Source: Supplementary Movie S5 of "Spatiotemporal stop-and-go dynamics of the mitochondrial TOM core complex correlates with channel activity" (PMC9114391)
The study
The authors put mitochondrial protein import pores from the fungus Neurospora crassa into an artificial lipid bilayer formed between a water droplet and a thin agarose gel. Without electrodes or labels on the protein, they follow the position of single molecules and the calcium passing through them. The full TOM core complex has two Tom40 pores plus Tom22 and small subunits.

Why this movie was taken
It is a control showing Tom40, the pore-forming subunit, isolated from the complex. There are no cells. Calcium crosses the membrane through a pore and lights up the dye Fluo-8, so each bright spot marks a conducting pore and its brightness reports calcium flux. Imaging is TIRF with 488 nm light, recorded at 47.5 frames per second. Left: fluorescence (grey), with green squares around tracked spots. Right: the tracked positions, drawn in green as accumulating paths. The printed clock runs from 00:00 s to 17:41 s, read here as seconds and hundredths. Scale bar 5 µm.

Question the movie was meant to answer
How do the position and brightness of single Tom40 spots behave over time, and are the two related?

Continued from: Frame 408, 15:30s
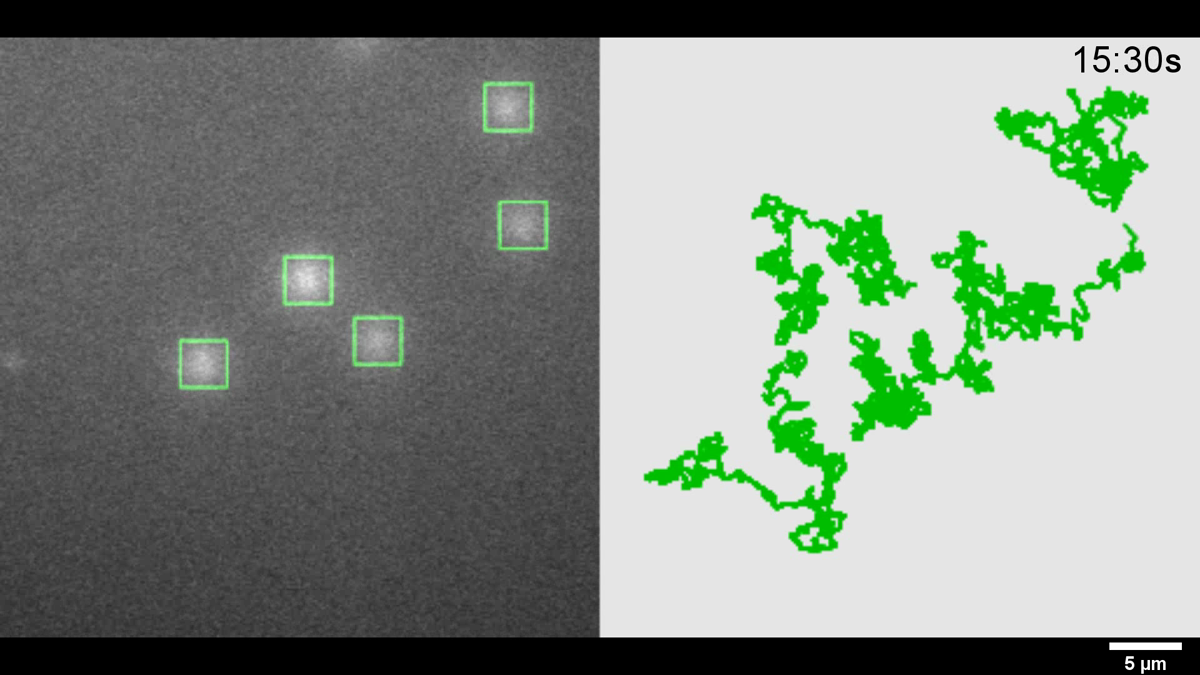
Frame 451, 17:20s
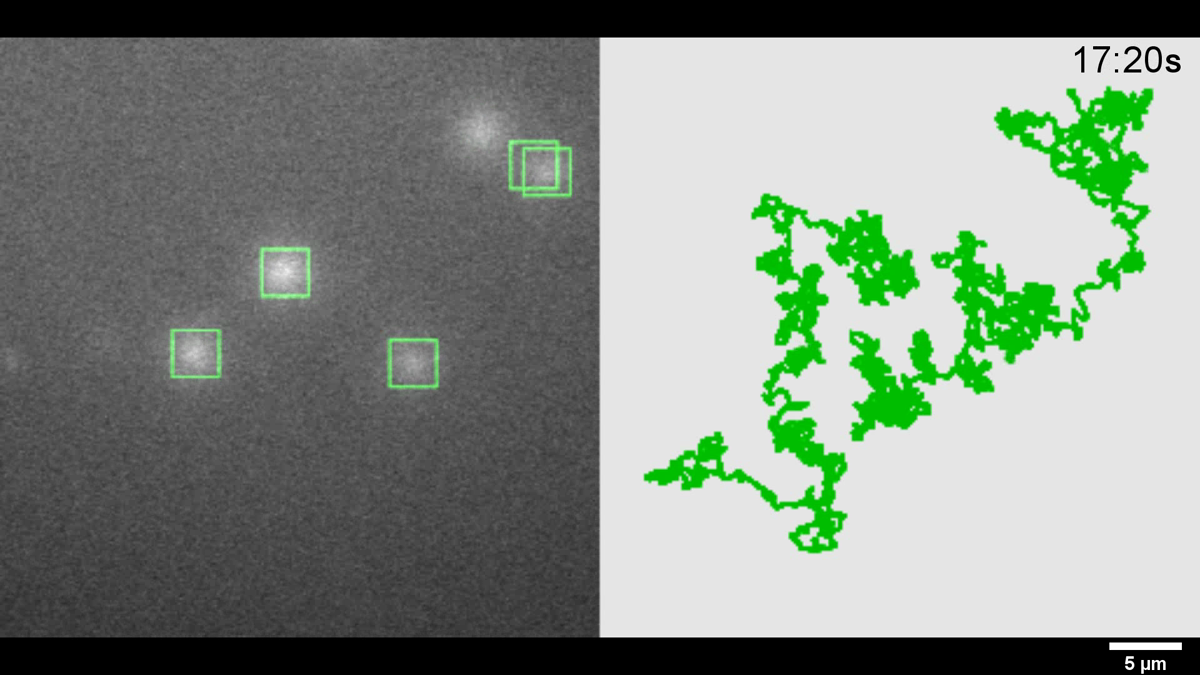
The two right-hand Tom40 barrels approach and part again, and both keep conducting. They narrow from about 8 µm to just under 4 µm, partly separate, and end as two glows about 5 µm apart. The boxes no longer match them: for the last frames two overlap on the dimmer glow and the brighter one has none. The brighter glow is still the upper-right pore, which can be followed without a gap and holds its signal, so the missing box is a tracking error and neither closure nor extra flux is needed to explain it.

Elsewhere, the lower central pore runs about 4 µm and partly returns. Its signal fades by about a quarter during the outward run, over some 0.4 s, and stays low. No abrupt step marks a closure, and the right central pore had also been dim in that part of the bilayer, so weaker illumination is the likelier cause, though lower flux cannot be excluded. The lower-left pore wanders but ends within 1 µm of its start, and the brightest drifts, then darts about 2 µm at the end, both without a step.

The very faint glow on the left also moves over 3 µm, still far dimmer than any tracked pore, so a low signal does not mean a held barrel. The upper-edge glow comes and goes.

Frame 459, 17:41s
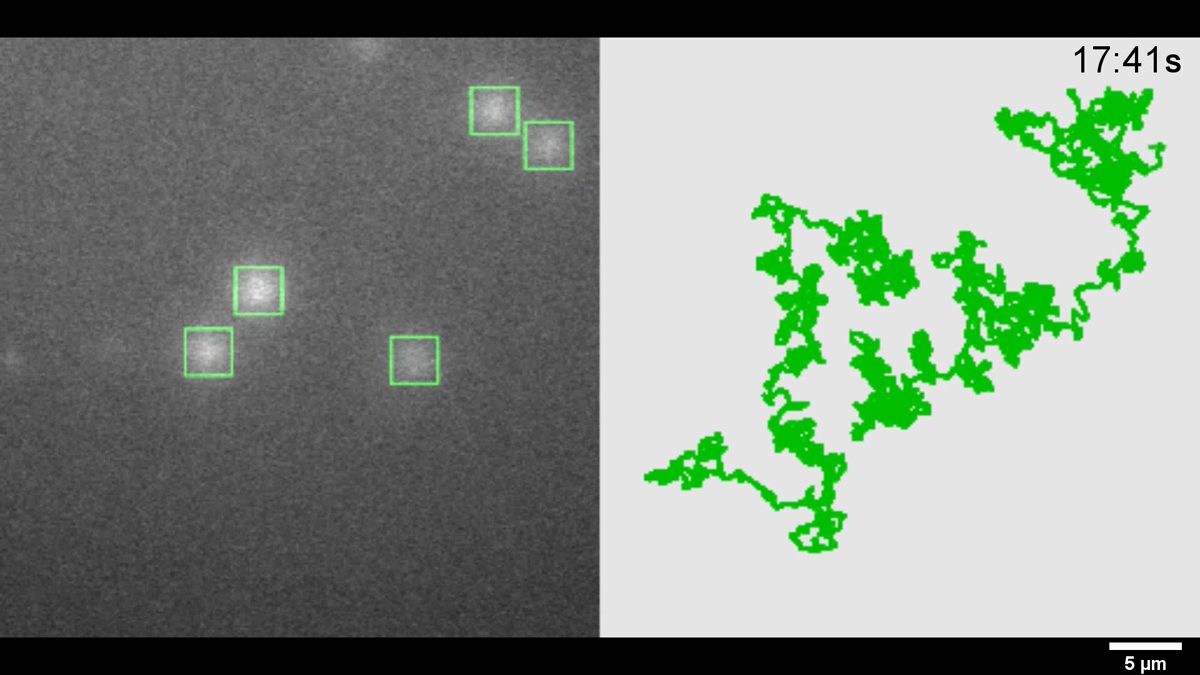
The two right-hand Tom40 barrels both prove to be open, since each glow now carries its own box. The upper-right one is only modestly brighter than its partner and unchanged from before the tracking error, so its flux has held steady through the encounter. The pair widens from about 5 to 6 µm, then narrows to 4.5 µm without joining.

The brightest pore shifts about 2 µm toward the lower-left one and keeps its rank. The lower central pore strays roughly 1.4 µm and returns, so it is not anchored. Over about 0.35 s, the shifts give about 2 µm²/s. The upper-edge glow is visible again, and the very faint one on the left remains.

Across the movie, no tracked barrel is lastingly held and none shows a lasting flux step tied to its motion; the one abrupt dip, near 06:33, was over in a frame and came in a moving pore. That fits an isolated barrel lacking a handle such as Tom22, although the faint mobile glow suggests that a barrel may also move while passing little calcium. Pores that stay closed would be invisible here.

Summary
Tom40 is the β-barrel channel of the mitochondrial import pore. Here it conducts calcium across a fluid bilayer without Tom22 or the small subunits, and calcium-bound Fluo-8 marks each open barrel. At 00:00 five tracked pores are conducting. By 04:11 all have wandered along crooked, doubling-back paths. Two upper-right barrels, one of them untracked at first, meet between 03:41 and 05:44: their dye plumes fuse shortly before 04:42, then separate. The untracked partner later leaves the field (by 07:11). Shortly before 08:26 the lower-left and lower central barrels come within about 3 µm and part again, and the two right-hand ones come just under 4 µm apart before 17:20. A much fainter glow, about one seventh as bright as a typical tracked pore, wanders on the left throughout.

By 17:41 the five net shifts range from about 2 to 16 µm, if identities held through the encounters. Displacements over 0.1–0.9 s give about 1.7–1.9 µm²/s and grow nearly in proportion to time, as free thermal motion predicts. All five tracked pores are still visible, so none closed for good.

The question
Largely answered for moving pores. Single Tom40 spots move throughout: even the tightest stretch of each path is no tighter than a random walk should give by chance. Brightness stays within smooth, place-dependent changes and a frame-to-frame flicker of about 2%. In four of the five pores, the slowest and fastest stretches have the same mean brightness to within about 2%. The right central pore is up to about 10% dimmer when fast, probably because it moved into a dimmer area. The one abrupt dip, a third of the right central pore's signal near 06:33, lasted a single frame and came while the pore was moving. So I see no link between motion and flux. In the study's full-complex movie (S1), by contrast, one spot falls to about half and then to near darkness once it is held in place. However, only five pores were tracked, illumination is uneven, and no barrel stopped, so the effect of stopping was never tested.

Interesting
1. A very faint glow diffuses at 1 µm²/s or more without becoming bright. It could be a Tom40 barrel in a low-flux state, which would separate low flux from arrest, or a leaky contaminant or defect. Confidence that it exists and moves is high, in its identity low. Sparsely labelled Tom40 imaged together with Fluo-8 would show whether it contains Tom40.

2. One pore stays brightest throughout (00:00–17:41). At the same place in the bilayer it is about 1.35 times as bright as the lower-left pore, so illumination alone does not explain it, and two fully open barrels would be expected to give nearer twofold. A somewhat wider open state is one guess. Confidence in the difference is high, in its cause low. Counting bleaching steps of labelled Tom40 could test it.

3. Close encounters never produce lasting pairs (04:11–05:44, 08:26, 17:20), so isolated barrels probably do not bind stably in this lipid. In the human core complex two Tom22 and a phospholipid connect the two Tom40s (PMC7522991), which suggests what is missing, although Tom22-lacking dimers are reported in mitochondria (PMC13695020). Confidence is moderate, because overlapping plumes hide real contact distances. Two-colour FRET, with and without Tom22, would test it.

4. A faint signal at the left edge stays fixed to within about 0.1 µm and at constant brightness throughout. It could be a trapped, weakly conducting pore, a membrane defect or dye stuck to the agarose. Confidence that it differs from the mobile spots is high; its identity is unknown. Removing calcium, or imaging a protein-free bilayer, would show whether it depends on flux through Tom40.

